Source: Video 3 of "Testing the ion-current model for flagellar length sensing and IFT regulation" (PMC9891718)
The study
The authors measure and manipulate calcium in the flagella of the green alga Chlamydomonas reinhardtii, and measure intraflagellar transport, to test whether calcium entry could tell a cell how long its flagella are.

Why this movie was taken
It is one of a set filmed in control cells, a calcium-channel mutant, and cells with altered external calcium. This is the mutant: a living pf2 ppr2 cell expressing DRC4-GCaMP. ppr2 has an insertion in the gene for CAV2, a voltage-gated calcium channel of the flagellar membrane. GCaMP (shown in grey, brighter when calcium rises) is fused to an axonemal protein, so it is anchored along the whole flagellum. Live imaging was done while flagella regrew after removal by pH shock, with cells on poly-lysine-coated glass under agarose, which keeps them from gliding. Single-channel TIRF microscopy, 20 frames per second, played in real time; no clock is printed. White scale bar 5 µm.

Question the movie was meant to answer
Does the calcium signal in the flagella of this mutant change over time, and if so when, where along each flagellum, and how strongly?

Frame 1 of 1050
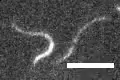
Two regrowing flagella, probably the pair from one cell, carry the calcium reporter along their axonemes; each shows about 7–8 µm of visible length, short of the 10–12 µm typical of full-grown Chlamydomonas flagella. The cell body is not visible, probably because it lies above the TIRF field. The lower ends converge and are probably the bases, but one frame cannot prove it.

Each flagellum is an axoneme within a membrane, built by intraflagellar transport (IFT) trains carrying tubulin to the tip. DRC4, missing in pf2, belongs to the nexin-dynein regulatory complex, so the fusion holds GCaMP in place and the signal can report local calcium. In the ion-current model, a longer flagellum has more channels and admits more calcium, which would restrain IFT entry as it grows. In other work CAV2, enriched distally, carries the influx behind the switch in beating during photoshock. Disrupting it here tests how much flagellar calcium activity depends on that channel.

At this moment GCaMP is dim along one flagellum and much brighter in the lower half of the other. That could be a local calcium rise, but closer contact with the glass or denser reporter would look similar; only change over time can separate them.

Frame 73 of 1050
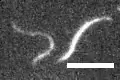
Calcium rises and falls in bursts within each flagellum, and the two flagella fire largely independently. The bright lower half of the left flagellum fades within 0.6 s as the lower part of the right one brightens and then fades in turn. By about 1.8 s GCaMP is bright along the whole left flagellum, which stays bright at 2.4 s and is dim again by 3.0 s. At 3.6 s the right flagellum is lit along its length, more weakly toward its upper end, while its partner is dim.

Both flagella hold their shape and the reporter is anchored, so this settles the earlier doubt in favour of calcium changes. Because one fires without the other, entry is probably gated locally in each flagellar membrane rather than driven by one cell-wide rise. Influx clearly persists in the CAV2 mutant, perhaps through other channels such as TRP channels or through residual CAV2. The smaller bursts favour the lower, probably proximal, halves. The largest look saturated, so their strength is underestimated.

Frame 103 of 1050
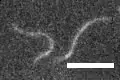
The right flagellum completes a burst and calcium then falls back, with both flagella dim by 5.1 s. Its calcium is near rest at 3.4 s, high in the lower half and grading outward at 3.5 s, still weak in the last 2 µm at 3.6 s, and high to the upper end by 3.7 s. About 8 µm therefore filled within roughly 0.2 s, far too fast for IFT trains (about 2-3 µm/s in other work) and probably faster than calcium spreads by diffusion, which travels at about 22 µm/s from the base in mammalian motile cilia (PMC4714969). Channels opening in succession along the membrane are the likelier cause. The lower half dims first, by 4.35 s, while the upper half stays bright; perhaps entry stopped there earlier, or the cell body drains calcium from the probable base.

Around 4.8 s the lower half brightens again as the upper half fades, a second, smaller rise that does not spread. The left flagellum also has a brief rise in its lower half and bend at 3.85 s, fading by 4.6 s. This overlaps its partner's burst, so firing is not strictly alternating, though one overlap does not show coupling. The fall probably reflects calcium extrusion and buffering, slowed in appearance by GCaMP's release of calcium.

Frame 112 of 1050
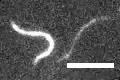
The left flagellum starts a new calcium burst at its lower, probably proximal, end, and within about 0.15 s the whole flagellum is flooded. GCaMP brightens weakly in the lower half by 5.4 s, saturates from that end through the bend by 5.5 s while the upper arm stays dim, and saturates to the upper end by 5.55 s.

That last step covers nearly 4 µm in one 50 ms frame, far beyond any motor transport. It is also hard to explain by calcium diffusing through buffered axoneme from a single entry site. More likely the first influx depolarises the flagellar membrane and opens channels along its length; in this CAV2 mutant, residual CAV2 or other channels would have to carry it. This strengthens the successive-opening idea.

The right flagellum keeps only a small rise near its lower end, faded by 5.55 s, so the large burst again stays within one flagellum.

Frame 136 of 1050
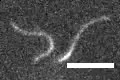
The left flagellum now clears its calcium along its whole length at about the same time, while its partner begins a new rise at its own lower, probably proximal, end. GCaMP stays saturated on the left until about 5.95 s, then falls steadily through 6.15 and 6.35 s and is dim by 6.55-6.75 s. Filling took about 0.15 s, but emptying takes most of a second, as expected if channels open briefly and pumps or exchangers then remove calcium more slowly. GCaMP's own calcium release probably stretches the fall, and saturation hides when it began.

Because no dimming front travels from the lower end, this decay favours removal all along the membrane and weakens the earlier idea that the cell body drains calcium.

The right flagellum stays dim until 6.55 s; by 6.75 s its lowest 1-2 µm is bright, grading to a weak rise farther up. This resembles the start of the left burst, but it could remain local.

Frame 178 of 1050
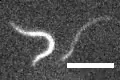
Both flagella now show local starts that fail, and the left one then goes from a lower-half rise to flooding. Calcium rises at the right one's lower, probably proximal, end twice without a full burst: the rise at 6.75 s has faded by 7.45 s, and a stronger one around 8.15 s fills the lower half, weakening upward, and is mostly gone by 8.5 s. The left flagellum also makes a brief lower-half rise at 6.9 s that fades without reaching the bend's far side. From about 8.4 s GCaMP brightens again in its lower half, and by 8.85 s it is saturated along most of the flagellum, weaker only in the last 1-2 µm.

This all-or-local behaviour suggests a threshold, and seeing both outcomes in the left flagellum shows that it does not simply separate two kinds of flagellum. A small influx probably dies out unless it depolarises the membrane enough to recruit channels farther along. The dimmer outer end may not have filled yet, or may lie farther from the glass.

Full left bursts were seen near 1.8, 5.5 and now 8.85 s, perhaps a recovery time of about 3 s, though three events cannot establish a rhythm.

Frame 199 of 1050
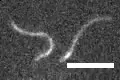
The left flagellum completes its burst out to the upper, probably distal, end and then clears its calcium, while the right one starts a new rise at its lower end. GCaMP in the last 1-2 µm on the left, weak at 8.85 s, is saturated by 9.0 s. That outer end had therefore simply not filled yet, and distance from the glass was not the reason. The burst again advances from the lower end outward, as expected if each stretch of membrane recruits channels in the next.

The signal holds through 9.2 s, then falls along the whole length from 9.4 to 9.9 s with no front from either end, as after the 5.5 s burst. This repeat supports removal by pumps or exchangers all along the membrane.

The right flagellum stays dim until 9.7 s; by 9.9 s its lowest 1-2 µm is bright, with a fainter rise beyond. As at 6.75 s, this comes while its partner is clearing, but two coincidences do not show coupling.

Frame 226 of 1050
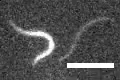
The left flagellum fires another large calcium burst while the right one's latest rise dies out locally. On the right, GCaMP at the lower, probably proximal, end fades between 9.9 and 10.6 s and never fills the flagellum, another start that probably stayed below threshold.

The left flagellum, dim by 10.35 s, makes two separate local rises before it fires. The first is modest, in the lower half at 10.6 s, and weakens by 10.8 s. The second, at 10.9 s, is strong and lies in the bend, while the lower end beside it stays weaker; it has partly faded by 11.0 s. Because this stretch barely moves and outshines the part nearer the probable base, calcium probably entered there through the local membrane, so rises need not start at the lower end. By 11.1 s the lower half is bright, and by 11.25 s the reporter is saturated from the lower end through the bend into the upper arm, leaving the outer 2 µm weaker. That resembles 8.85 s, when the outer end filled last. The small rises may have been failed starts, or may have primed the membrane.

This burst comes about 2.4 s after the last, against roughly 3.7 and 3.4 s before, so a fixed 3 s recovery looks less likely than chance triggering after a shorter recovery.

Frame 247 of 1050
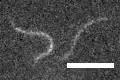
The left flagellum carries its burst out to the upper, probably distal, end and then clears its calcium, while the right one stays near rest. GCaMP in the outer 2 µm, weak at 11.25 s, is saturated by 11.4 s, so the outer end again fills last, as with the 8.85 s burst. The whole flagellum holds through 11.6 s, begins to dim by 11.8 s, and falls together along its length to a weak signal by 12.3 s, again with no front from either end.

Although this burst came after a shorter wait, its plateau and decay last about as long as in the previous two. Once triggered, the event is therefore probably shaped by channel closing and calcium removal in the membrane, with chance mostly setting when it starts. If so, burst frequency could largely set average calcium, though saturation hides peak differences.

The right flagellum shows only flicker-level brightening by 12.3 s; the absence of a clear rise as its partner clears weakens the case for coupling.

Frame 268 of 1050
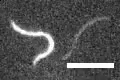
The left flagellum fires again, and calcium entry can be followed from its lower, probably proximal, end outward. GCaMP stays dim until 12.8 s, then brightens in the lowest 2 µm by 13.0 s. By 13.2 s it is saturated through the bend while the upper arm remains at rest, and by 13.35 s the whole flagellum is flooded.

The front crosses about 2.5 µm in 0.2 s, then nearly 4 µm in at most 0.15 s, so it probably speeds up. Simple diffusion from one entry site should slow with distance, so this favours depolarisation recruiting channels ahead of the calcium. In other work CAV2 is enriched distally, so a lower-end start probably uses another channel; what carries the outer part here is still unclear.

This burst comes about 2 s after the last, continuing a shortening of the waits (3.7, 3.4, 2.4 s), which could be chance or rising excitability. The right flagellum stays dim, again showing that firing is confined to one flagellum.

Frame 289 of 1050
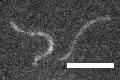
The left flagellum ends this burst by clearing its calcium along its whole length, while its partner stays near rest. GCaMP remains saturated until about 13.7 s, has begun to fall everywhere by 13.9 s, and drops steadily to a weak, patchy signal by 14.4 s, with no dimming front from either end. The bend stays slightly brighter, perhaps because it lies closer to the glass or holds more reporter.

Calcium rose at the lower, probably proximal, end 0.2-0.3 s before the outer end, so if each stretch ran its own timer, the lower end should clear first. Falling together suggests a shared stop signal, probably repolarisation closing channels along the membrane at once, although saturation could hide an earlier fall there. The decay is about as fast as before despite the 2 s wait, so calcium removal shows no sign of fatigue.

The right flagellum's faint brightening at its lower end by 14.4 s is within flicker.

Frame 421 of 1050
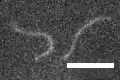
The left flagellum fires one more full calcium burst, but between full bursts it keeps making local rises, while its partner stays at rest throughout. In the lower, probably proximal, half GCaMP rises strongly at 14.5-14.8 s and again at 15.6 s, and both rises die out. The full burst begins at about 16.35 s and lights the whole length within about 0.1 s, too quickly to see where it started; it is dim again by 17.7 s. A weaker lower-half rise follows at 19.2 s.

At 20.0 s calcium rises instead in the upper arm, about 5 µm from the lower end, while the lower end is at rest. Over the next 0.3 s it spreads about 2 µm toward the bend and more weakly outward, then fades by about 20.7 s. This is probably entry through the mid-flagellar membrane followed by diffusion, so calcium need not come from the cell body or the base.

The full burst began about 3.4 s after the last, so the shortening waits did not continue, which favours chance triggering. No full burst follows in the next 4 s, but the local rises show that the membrane is still admitting calcium and usually fails to recruit its whole length. The right flagellum has shown no full burst since about 4 s despite similar visible length. If calcium reports length, IFT control would probably need to average over much longer than a few bursts.

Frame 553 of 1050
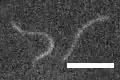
The left flagellum makes another partial rise and then fires two full calcium bursts that fill from the outer part toward the lower, probably proximal, end, the reverse of earlier ones. At 21.3-21.5 s GCaMP brightens from the lower half through the bend, stops in the nearer part of the upper arm, and fades by 22 s. The first full burst begins at about 23.6 s: the upper arm and outer end are bright by 23.7 s, the bend follows, and the lowest 1-2 µm is last, by 23.9-24.0 s. The second begins in the outer 2 µm at 25.8 s, reaches the upper arm and bend by 25.9 s, and the lower end by 26.0 s. The bend barely moves, so changing contact with the glass does not explain this order.

The excitable membrane can therefore be triggered at either end, and a burst can run toward the base. That argues against calcium simply entering from the cell body, and suggests that channels able to start a burst are spread along the flagellum even with CAV2 disrupted.

In both bursts calcium falls along the whole length at nearly the same time, by 24.5 and 26.8 s, so the lower end, which filled last, stays high for the shortest time. Whichever end starts, the end comes together, which strengthens the idea of a shared stop such as repolarisation. The full bursts are about 2.2 s apart after a gap of about 7 s. The right flagellum stays near rest, so similar length does not bring similar firing.

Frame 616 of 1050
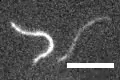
The left flagellum makes one failed start and then a full burst, showing again that the same membrane can produce either outcome. GCaMP there is near rest until 28.65 s, brightens strongly in the lowest, probably proximal, 2 µm and weakly into the bend at 29.2 s, and has faded by 29.7 s with the upper arm never lit. It is near rest at 30.4 s, yet at 30.5 s calcium is high in the lower arm, bend and nearest upper arm, weaker at the extreme lower end and weakening outward; the outer end follows by about 30.7 s. This burst therefore starts in the lower half around the bend and spreads outward, unlike the two before it, which started farther out.

The failed rise came about 3 s after the last full burst, a wait that has allowed full bursts before, so incomplete recovery alone does not readily explain it. More likely the opening of channels varies by chance in time and place, and only a large enough depolarisation recruits the rest.

The right flagellum stays near rest; its brighter lowest 1 µm has also changed angle, so closer contact with the glass could explain it.

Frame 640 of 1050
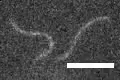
The left flagellum clears the calcium from its latest burst and returns close to rest, while its partner stays quiet. GCaMP is still near saturation at 30.95 s, has dropped sharply along the whole length by 31.15 s, is weak by 31.35 s and changes little after 31.55 s. Most of the fall takes about half a second and then levels off, as expected if removal slows once calcium nears its resting level.

The lower, probably proximal, arm and bend are, if anything, slightly brighter than the upper arm at 31.35 s. This again gives no sign of calcium draining first toward the cell body, and supports removal along the membrane. The failed start before this burst did not noticeably alter its clearance, so triggering seems more variable than recovery.

The right flagellum's brighter lowest 1 µm fades by 31.35 s, but that end keeps shifting angle, so a small local calcium rise cannot be separated from changing contact with the glass.

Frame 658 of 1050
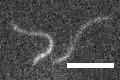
The left flagellum probably begins a new, modest calcium rise in its lower, probably proximal, half. GCaMP stays near rest until about 32.4 s, brightens from the lower arm into the bend by 32.55 s, and is clearly stronger there by 32.85 s, while the upper arm changes little. The lower end shifts during this rise, so closer contact with the glass may add to the signal, but the bend brightens while barely moving, which favours calcium. The rise is slower and weaker than the start of a full burst, suggesting that few channels are open so far; it could still die out or recruit the rest. It comes about 2 s after the last burst was seen.

The right flagellum's lowest 1-2 µm also brightens slightly by 32.85 s, but its changing position leaves this uncertain. Both lower ends have moved the same way by roughly half a micrometre, as expected if both are bases tugged by one shifting cell body, supporting the earlier assignment.

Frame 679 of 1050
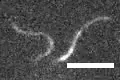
The left flagellum's modest rise becomes a full calcium burst, and after it ends its partner fires strongly for the first time since about 10 s. On the left the upper arm is still at rest at 32.85 s and the whole flagellum is bright to the outer end one frame later, at 32.9 s. The slow start therefore recruited the remaining 4-5 µm within about 50 ms, near 100 µm/s, which diffusion cannot explain and an electrical signal along the membrane can. The burst is falling by 33.2 s and weak by 33.55 s. It lasts about 0.6 s at half height, against 0.7-1.1 s for earlier ones, so duration is not as fixed as I suggested; perhaps the slow build-up inactivated some channels or fewer opened.

On the right, a small spot near the base at 33.0 s fades by 33.2 s. Between 33.7 and 33.9 s calcium then rises along the lower 3-4 µm, weakening outward. The middle stretch brightens without moving much, so this is calcium rather than glass contact. The right flagellum's long quiet was therefore not loss of channels or reporter. Its firing just after its partner recalls 6.75 and 9.9 s, but coupling remains unproven.

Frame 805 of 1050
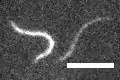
Both flagella now make mostly local calcium rises, until the left one fires a full burst that starts in its middle. On the right, the rise of 33.9 s stays in the lower 3-4 µm and subsides by 34.3 s; a second one like it at 34.4-35.0 s also never reaches the outer half. The left has a lower-half rise at 34.7-34.9 s alongside it, then one confined to the bend and adjoining upper arm at 35.4-35.5 s, with weaker ones there at 37.1 and 37.6 s. That stretch barely moves and the lower end stays at rest, so calcium probably enters there directly.

At 38.8 s the left brightens briefly in its lower half, and 0.1 s later the right rises in its lowest 2-3 µm. The right stays raised, with small repeats, until about 40.4 s. At 40.1 s the left is saturated in the bend and upper arm while its lowest and outermost parts are weaker, and by 40.2 s it is lit from end to end.

The two flagella start in either order and sometimes within 0.1 s of each other, but both are active so often that such coincidences are expected by chance. The left's gap of about 7 s between full bursts is filled with local rises, so channels kept opening but the rises rarely recruited the whole length. Full bursts now have been seen to begin at the lower end, the outer end and the middle, so no single site seems to hold the trigger.

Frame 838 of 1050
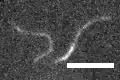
The left flagellum clears the calcium of its burst, and the right one then starts a new rise in its lower, probably proximal, part. On the left, GCaMP is still near saturation at 40.75 s, has fallen along the whole length by 41.0 s, is weak by 41.3 s and is close to rest by 41.6 s. The lower arm looks slightly weaker than the bend at 40.75-41.0 s, so calcium may fall a little earlier near the base here, but that end also shifts and no front travels outward. Removal along the whole membrane remains the better reading.

The right flagellum is dim through 41.6 s, then within 0.25 s brightens strongly over its lowest 2-3 µm, with little change farther out. Its lower end swings as this happens, but the brightening extends into a stretch that barely moves, so calcium probably rose there. Whether it recruits the outer half is still open.

This again follows a partner's burst, as at 33.9 s, but the rise at 39.15 s came before one, so coupling remains unproven.

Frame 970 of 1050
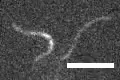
The right flagellum keeps making small calcium rises near its lower, probably proximal, end, while the left one makes local rises at changing sites, several of them in its middle. On the right, the rise of 41.8 s stays within the lower 2-3 µm and fades by 42.3 s; others follow at about 42.7, 43.4, 45.1 and 46.7 s. The strongest, at 45.1 s, extends about 4 µm, and none reaches the outer half.

On the left, a lower-half rise at 41.9-42.0 s is followed by one in the bend at 42.3 s, another in the bend at about 45.0 s and a weak lower one at 45.9 s. At 47.2 s the whole flagellum is near rest, and at 47.3 s calcium is up in the upper arm about 4-6 µm from the lower end, while the lowest 2 µm stays at rest; it fades by 47.8 s. At 48.3 s a separate rise begins in the bend and adjoining arm and is strongest in the bend at 48.4 s, with both ends weaker.

These mid-flagellar rises start from rest, so they are not the remains of a full burst. With the bend barely moving, changed glass contact is unlikely. Calcium probably enters through channels in the local membrane, which means that in this CAV2 mutant openings can occur well away from the base. They remain local, so too few channels probably open to depolarise the whole flagellum.

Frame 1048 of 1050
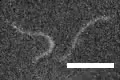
The left flagellum's mid-flagellar calcium rise drifts toward its lower, probably proximal, end as it fades, and both flagella then make only small local rises until the movie ends. GCaMP in the bend falls from 48.5 s while the lower arm brightens, reaching its highest at about 48.6-48.8 s, and both are low again by 49.1 s. A shift of 2-3 µm in about 0.3 s, weakening as it goes, is what calcium diffusing from a local entry site would give, unlike the near-instant filling of full bursts. Pumps or exchangers probably removed the rest along the way.

The left shows weak lower-end rises at about 49.5 and 50.8 s. The right has one in its lowest 2 µm at 48.8-49.0 s, and weaker ones near 49.9 and 51.3 s. Some of these coincide with shifts of the lower ends, so contact with the glass may add to the weakest. The right flagellum's lowest 1-2 µm shifts and weakens by 52.35 s, probably losing contact.

Over 52 s, then, calcium in this CAV2 mutant rose in irregular bursts, filling the left flagellum eleven times and the right one once, with many local rises between. The absence of a full burst in the last 12 s could be chance. Such unequal firing at similar visible lengths means brief calcium readings would report length poorly. One cell cannot show how much activity the mutation removes; that needs many control cells.

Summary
Each regrowing flagellum encloses an axoneme in a membrane that lets calcium in. Axoneme-anchored GCaMP shows calcium rising in brief, irregular bursts, with no clear coupling between the two flagella. The left flagellum filled along its whole length eleven times, starting near 1.5, 5.4, 8.7, 11.1, 13.0, 16.4, 23.7, 25.8, 30.5, 32.9 and 40.1 s. Between these it made many local rises, in its lower, probably proximal, half (such as 14.7, 21.4 and 29.2 s) or in its bend and upper arm (10.9, 20.2, 35.4, 47.3 and 48.4 s). The right flagellum filled once, at 3.5-3.7 s, made several lower-end rises until about 10 s, stayed quiet for about 20 s, and then made small lower-end rises until the end. Full bursts began at no fixed site: the early ones at the lower end, those at 23.7 and 25.8 s in the outer part, and those at 30.5 and 40.1 s around the middle. They filled the flagellum within about 0.1-0.4 s, then fell along the whole length nearly together, mostly within half a second. Probably a small local influx dies out unless it depolarises the membrane enough to open channels along it, and pumps or exchangers then remove calcium.

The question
Yes, flagellar calcium in this mutant changes over time, and the movie shows clearly when and where. Full bursts appear in the left flagellum at frames 112, 178-180 and 268, with near rest between them at frames 289 and 1048. Partial lower-half rises appear at frames 1 and 658, a mid-flagellar rise at frame 970, and right-flagellum rises at frames 73 and 679. Strength is answered only in part: large bursts saturate, the resting signal falls by roughly a quarter, probably by bleaching, and the lower ends shift against the glass. In the companion movies a control cell also bursts repeatedly in one flagellum and rarely in its partner, while a cell in EGTA shows no bursts, as expected if calcium enters from outside. One cell of each kind cannot show how much CAV2 loss reduces activity, and length dependence was not tested.

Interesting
1. A burst can start at the lower end, the outer end or the middle, and the whole membrane is then recruited. At 32.9 s the last 4-5 µm filled in one 50 ms frame (frames 658-659), far faster than motors or the roughly 22 µm/s spread of calcium in mammalian motile cilia (PMC4714969), whereas local rises spread slowly enough for diffusion. This suggests a threshold and regenerative opening of channels other than CAV2, or of residual CAV2; PKD2, found mainly in the distal region (PMC10846610), is one candidate. Confidence: high that start sites vary, moderate for the mechanism. Test with faster, unsaturated imaging, a voltage indicator, channel blockers, and mutants in other channels, after measuring residual CAV2.

2. Two flagella of similar visible length, probably from one cell, fire very unequally. They may differ in channel number or excitability, perhaps through mother-daughter age or eyespot side; in a mutant lacking CYB5D1 the flagellum nearer the eyespot fires more often (PMC13505981). The control movie's unequal pair suggests that CAV2 loss is not needed for this. Confidence: high for the difference here, low for the cause. Test by marking the eyespot to identify each flagellum, comparing many pairs, and measuring IFT entry in each.

3. Whichever end fills first, calcium in the left flagellum falls everywhere nearly together, so the last part to fill stays high for the shortest time. This suggests shared repolarisation and removal along the membrane. Confidence: moderate, because saturation hides the start of the fall, and the right flagellum's one full burst dimmed first at its lower end. Test with a lower-affinity reporter, a voltage indicator, and inhibition of calcium pumps or exchangers.

